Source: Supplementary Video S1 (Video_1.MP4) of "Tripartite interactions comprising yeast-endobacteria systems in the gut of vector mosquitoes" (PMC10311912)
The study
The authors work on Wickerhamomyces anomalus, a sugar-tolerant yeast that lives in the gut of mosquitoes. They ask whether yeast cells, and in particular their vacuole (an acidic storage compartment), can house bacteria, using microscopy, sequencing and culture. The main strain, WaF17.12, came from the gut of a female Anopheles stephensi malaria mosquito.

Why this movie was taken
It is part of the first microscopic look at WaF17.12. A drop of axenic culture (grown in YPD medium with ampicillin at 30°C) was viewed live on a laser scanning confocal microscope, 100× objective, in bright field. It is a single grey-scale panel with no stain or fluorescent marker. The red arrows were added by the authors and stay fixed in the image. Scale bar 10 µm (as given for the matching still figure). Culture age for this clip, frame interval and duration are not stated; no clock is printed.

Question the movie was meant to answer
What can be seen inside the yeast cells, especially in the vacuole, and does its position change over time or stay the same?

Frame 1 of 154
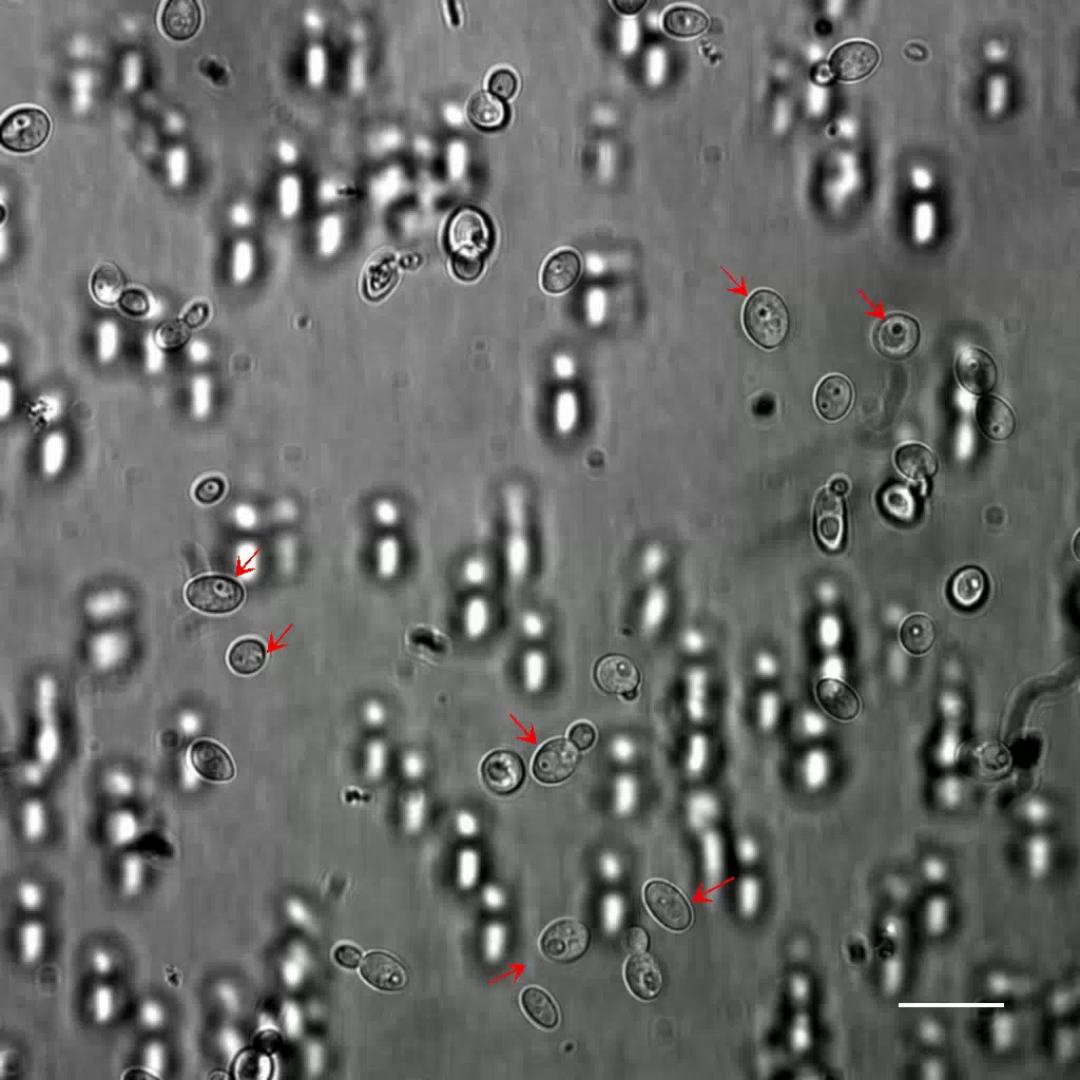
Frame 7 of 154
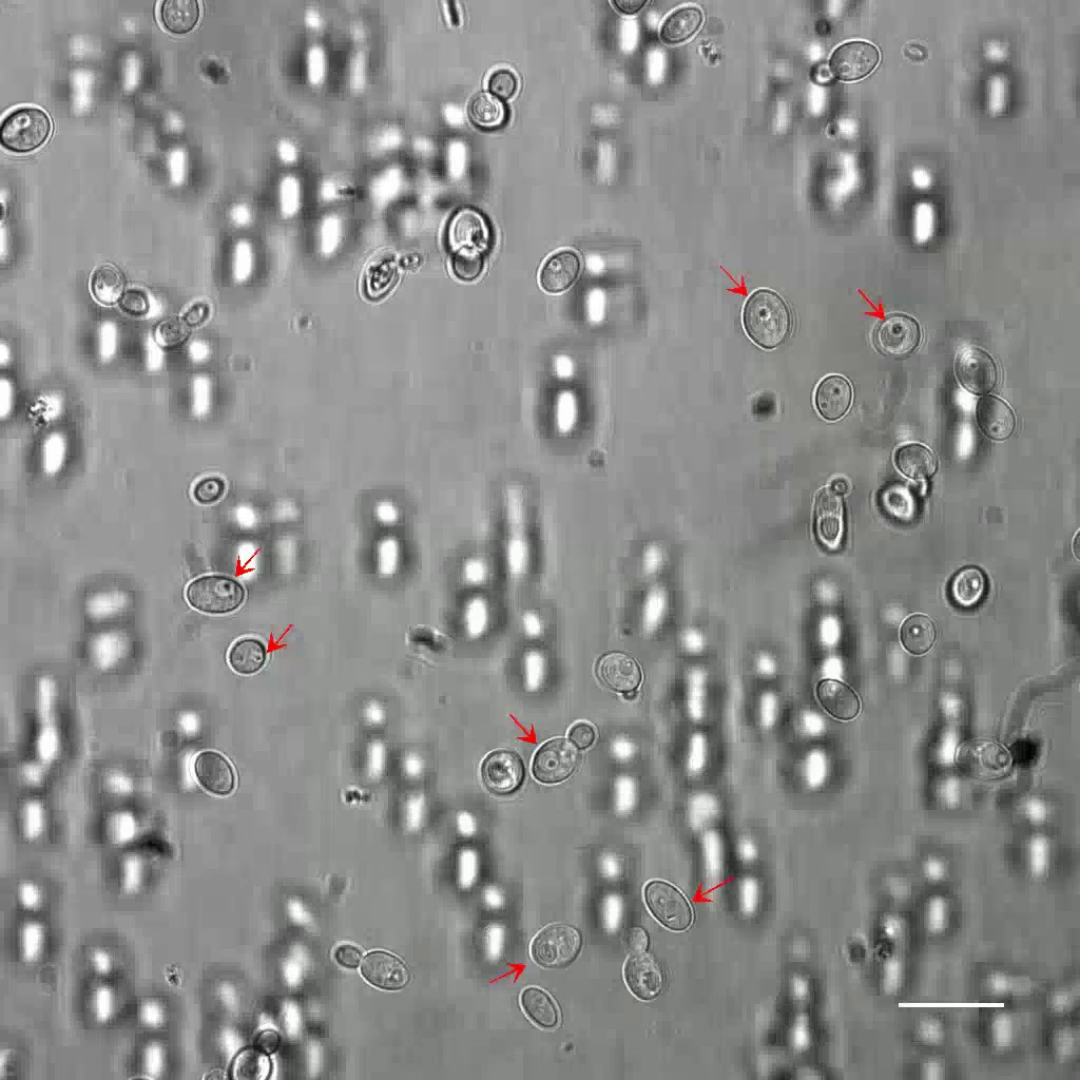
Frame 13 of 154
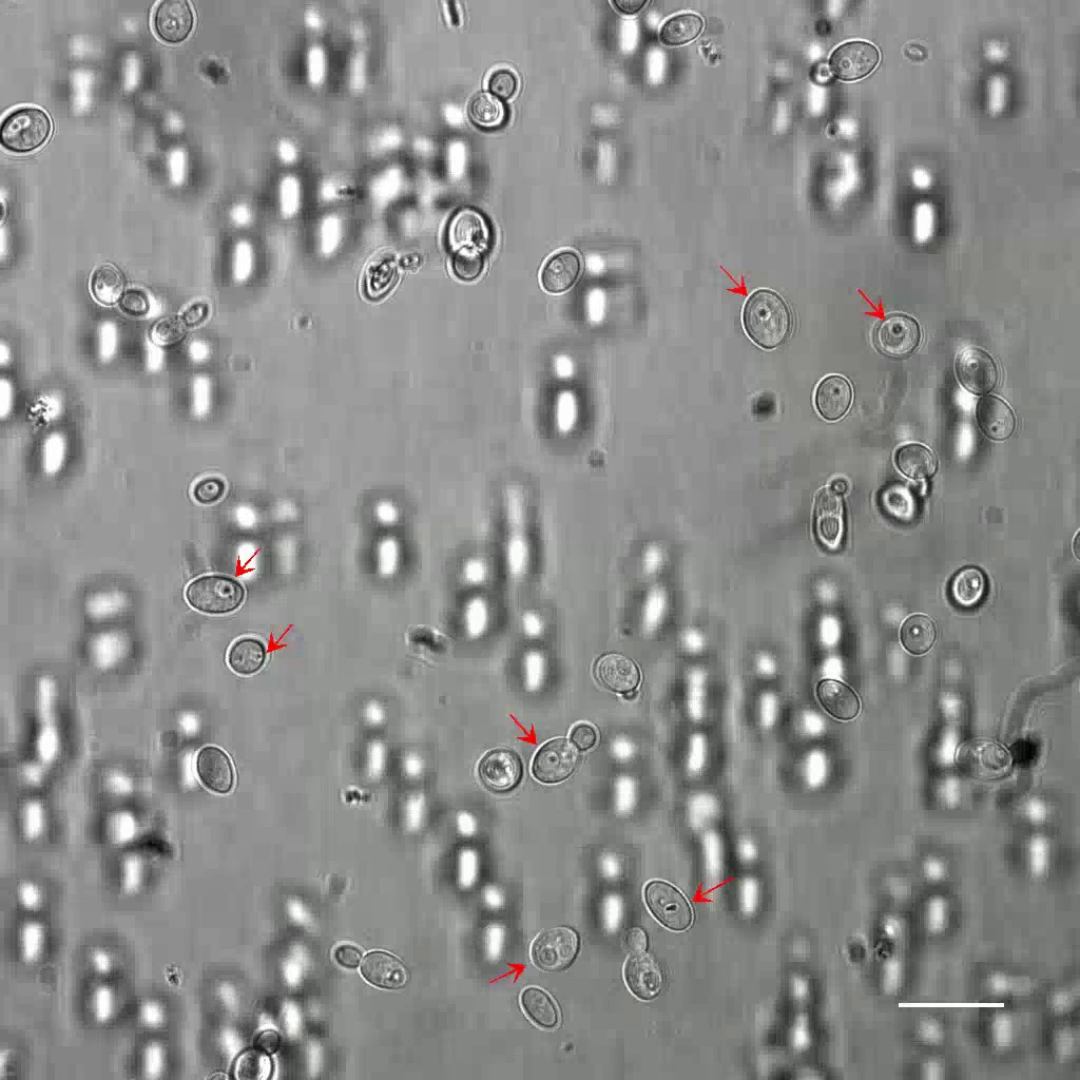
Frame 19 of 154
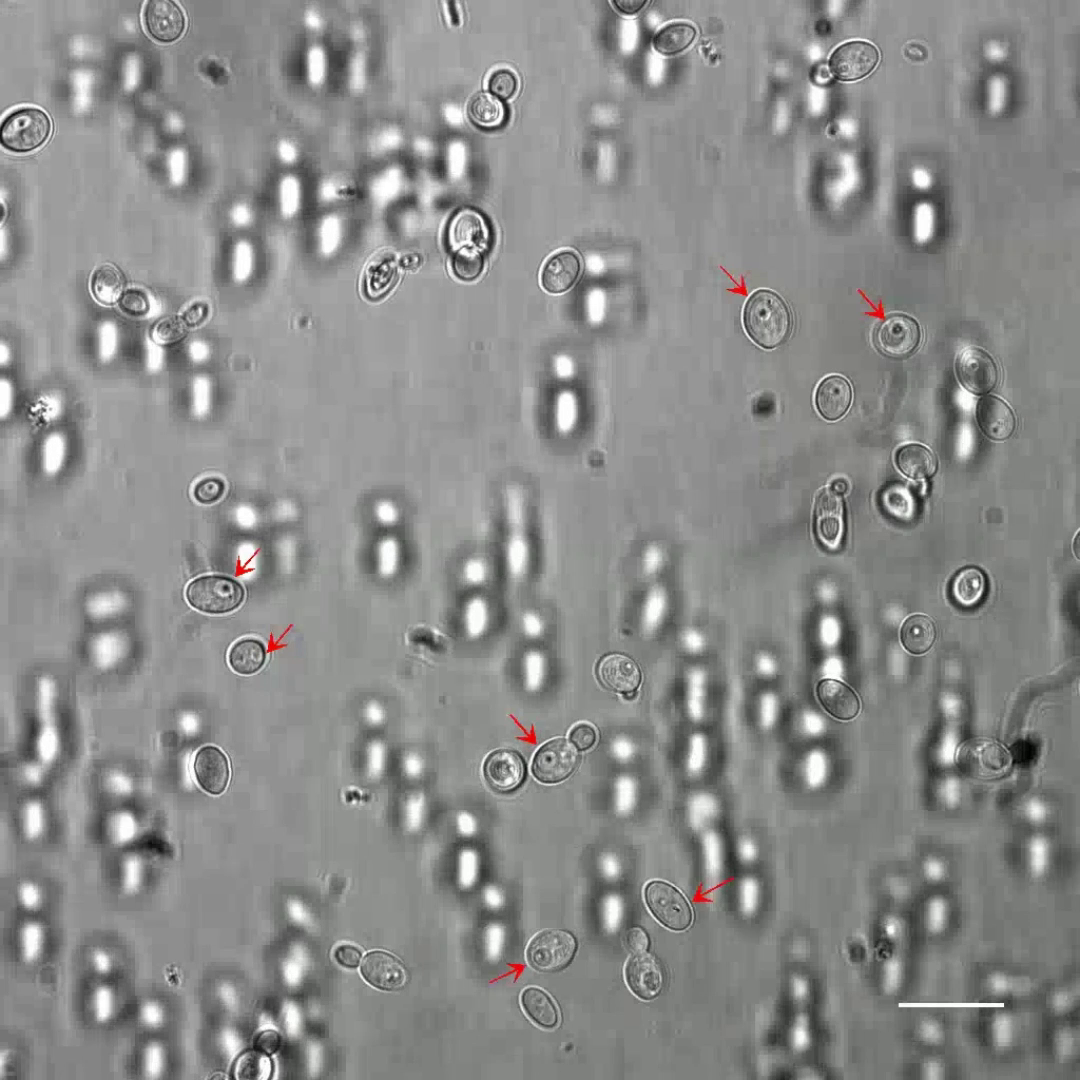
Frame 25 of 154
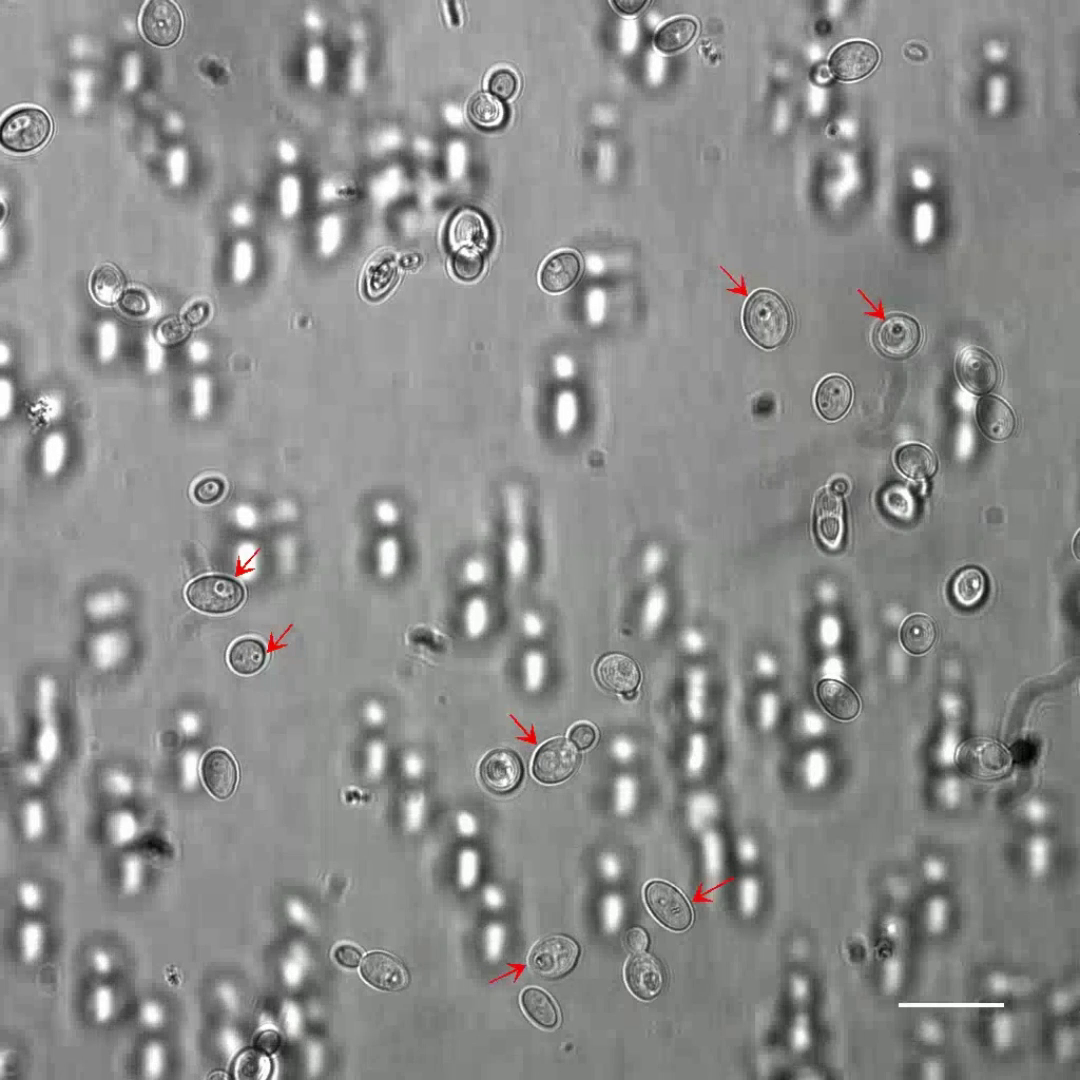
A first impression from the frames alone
Compact bodies shift position inside clear rounded spaces of otherwise still yeast cells. Seen: the body of the left oval moves about 0.1-0.7 µm between successive images, always within one clear space, and alternates between dark spot and pale-centred ring. The central mother's body moves (7, 13, 19), is lost (25), and faint rings return (31, 43) while wall and bud stay crisp. Inference: these are particles loose in watery fluid, most likely vacuolar sap, that also drift in depth. Established knowledge: crowded cytoplasm restrains a particle near 1 µm much more than sap does. Bacteria living in the vacuole would be remarkable, but polyphosphate granules and autophagic bodies ('dancing bodies') also move this way, and no step needs self-propulsion.

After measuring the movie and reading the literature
Particles jiggle inside fluid compartments of still yeast
In at least two yeast cells a small body changes place and apparent depth inside one clear compartment while the cell wall stays put, as the source paper already reports, but nine still images looped three times cannot show whether it is a bacterium or an inert particle pushed by random molecular collisions.

What the bodies are, and whether they lie in the vacuole, is untested in this movie: there is no stain and no clock. What can be tested is whether they move, and they do.

A loose particle in a watery compartment should wander while the cell stays still. In the left oval cell a dark body moves 0.11-0.65 µm between successive images, within one clear space, while the wall shifts by no more than 0.04 µm. It switches between dark spot and pale-centred ring, its centre going from about 40 to 80-95 grey levels. The body in the central budding mother moves 0.69, 0.46 and 0.30 µm over four images, disappears, and returns as a faint ring. So 2 of 7 arrowed cells have measured motion; 3 more change by eye or outline. In 2 of 7 the main body is static. Across four control cells in the field, the tracked body steps by about 0.02 µm, which rules out drift, refocusing and compression. The controls are not perfect: two of those cells have a second body that comes and goes, and one tracked body drifts in brightness.

The base is small. The 154 frames are nine images looped three times. Each step can be as large as the compartment, so speed, diffusion and propulsion cannot be measured.

The interpretation is partly supported. Confined thermal motion in fluid, with drift in depth, is the simplest account; vacuolar sap is likely but unlabelled. One arrowed cell holds an elongated body, 0.7-1.1 by 0.3-0.5 µm, that changes orientation; it could be a bacterium or an irregular granule.

The source paper reports the motion and cites this video, and supports bacteria with electron microscopy, FISH, live/dead stain and culture. Yet moving bodies are counted in about 70% of cells on day 4, while each fluorescence field shown marks one cell among dozens; poor probe entry may explain part of this. Similar bodies were reported in other yeasts. Autophagic bodies show Brownian movement in Komagataella vacuoles after three days in YPD, though in a protease-deficient strain. Two Candida studies saw no such bodies in control yeast, which favours bacteria there.

I conclude that the movement is real, ordinary and already published. Added here are the measured steps with a same-field static control, and the loop structure. That moving-body counts overstate bacterial carriage is an untested suggestion, about 0.4. Staining the same moving bodies for bacterial RNA and for polyphosphate or autophagy markers would decide.

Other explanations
1. Living bacteria as most of the moving bodies (authors' reading), about 0.35; higher that a few cells contain some. For: FISH and live/dead spots, TEM, 16S sequences, culture of three genera, elongated body in one cell; control yeasts without moving dots in other studies. Against: no probe on these bodies; one marked cell per fluorescence field against a 70% count; specific PCR signals lost after 3-4 yeast generations. The paper notes poor probe access to the vacuole, which weakens the rarity argument.
2. Self-propelled bacteria: <0.05; no step requires it, but the sampling cannot test it.
3. Bodies in cytoplasm moved by transport: about 0.1; the clear surround and back-and-forth positions argue against it, without a membrane marker.
4. Drift, refocus, compression or stretching: <0.03 for the left oval, excluded by walls and static bodies in the same images. May contribute in the central mother at image 9.
5. Independent repeats in frames 53-154: excluded, a loop.

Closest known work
Nearest: PMC10311912 (source; opened to Methods 4.5): the same observation in the same movie, read as bacteria. Left over as new: only measured steps with a same-field static control, and the loop structure.
PMC8087679 (opened, passages): rapidly moving bacteria-sized bodies in yeast, phase contrast and movies; bodies in 25 of 29 strains by staining; other yeasts.
PMC10852334 (opened, passages): BLBs moving rapidly in Candida vacuoles, stills at 0, 6, 18, 38 s and a video; none in reference C. albicans.
PMC9368807 (opened, passages): moving dense dots in C. albicans after co-incubation with H. pylori, not in yeast alone; supports bacteria there.
PMC7350375 (opened, passages): cites the 1998 report of rapidly moving BLBs in Candida vacuoles.
PMC7730393 (opened, passage): Brownian movement of intact lipid-droplet-containing autophagic bodies in protease-deficient Komagataella after 3 d in YPD; closest non-bacterial precedent; differs in species, mutation and fluorescence.
PMC9700044 (opened, passages): autophagic bodies by phase contrast in atg15 vacuoles; no motion passage found.
Polyphosphate 'dancing bodies': no paper showing them was found by these searches; that option rests on established knowledge.

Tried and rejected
First tracker (darkest point in a box) locked on walls for the left oval, central mother, left small and lower right cells; its body steps are discarded, and the wall shifts, static controls and hold-repeat checks kept. The hold-repeat check shows that images repeat; for the central mother it reads wall or body indifferently. Second tracker (dark-blob filter in a circle) was checked by overlay: valid for left oval images 1-8, central mother 1-4, 6 and 8, and the four controls; rejected for left small and for parts of lower right. A tighter window on left small gives candidate points, not checked by overlay and not used. No diffusion fit: 9 positions, no time base. Temporal-variance hot spots were hand-picked and include cells that move, so they are not a prevalence count; two control bodies (13.4 and 11.0) vary more than the quietest three (4.7-6.3), though less than the left oval (45.9). Frames 53-154 rejected as repeats. Searches for polyphosphate or 'dancing body' motion papers found none.

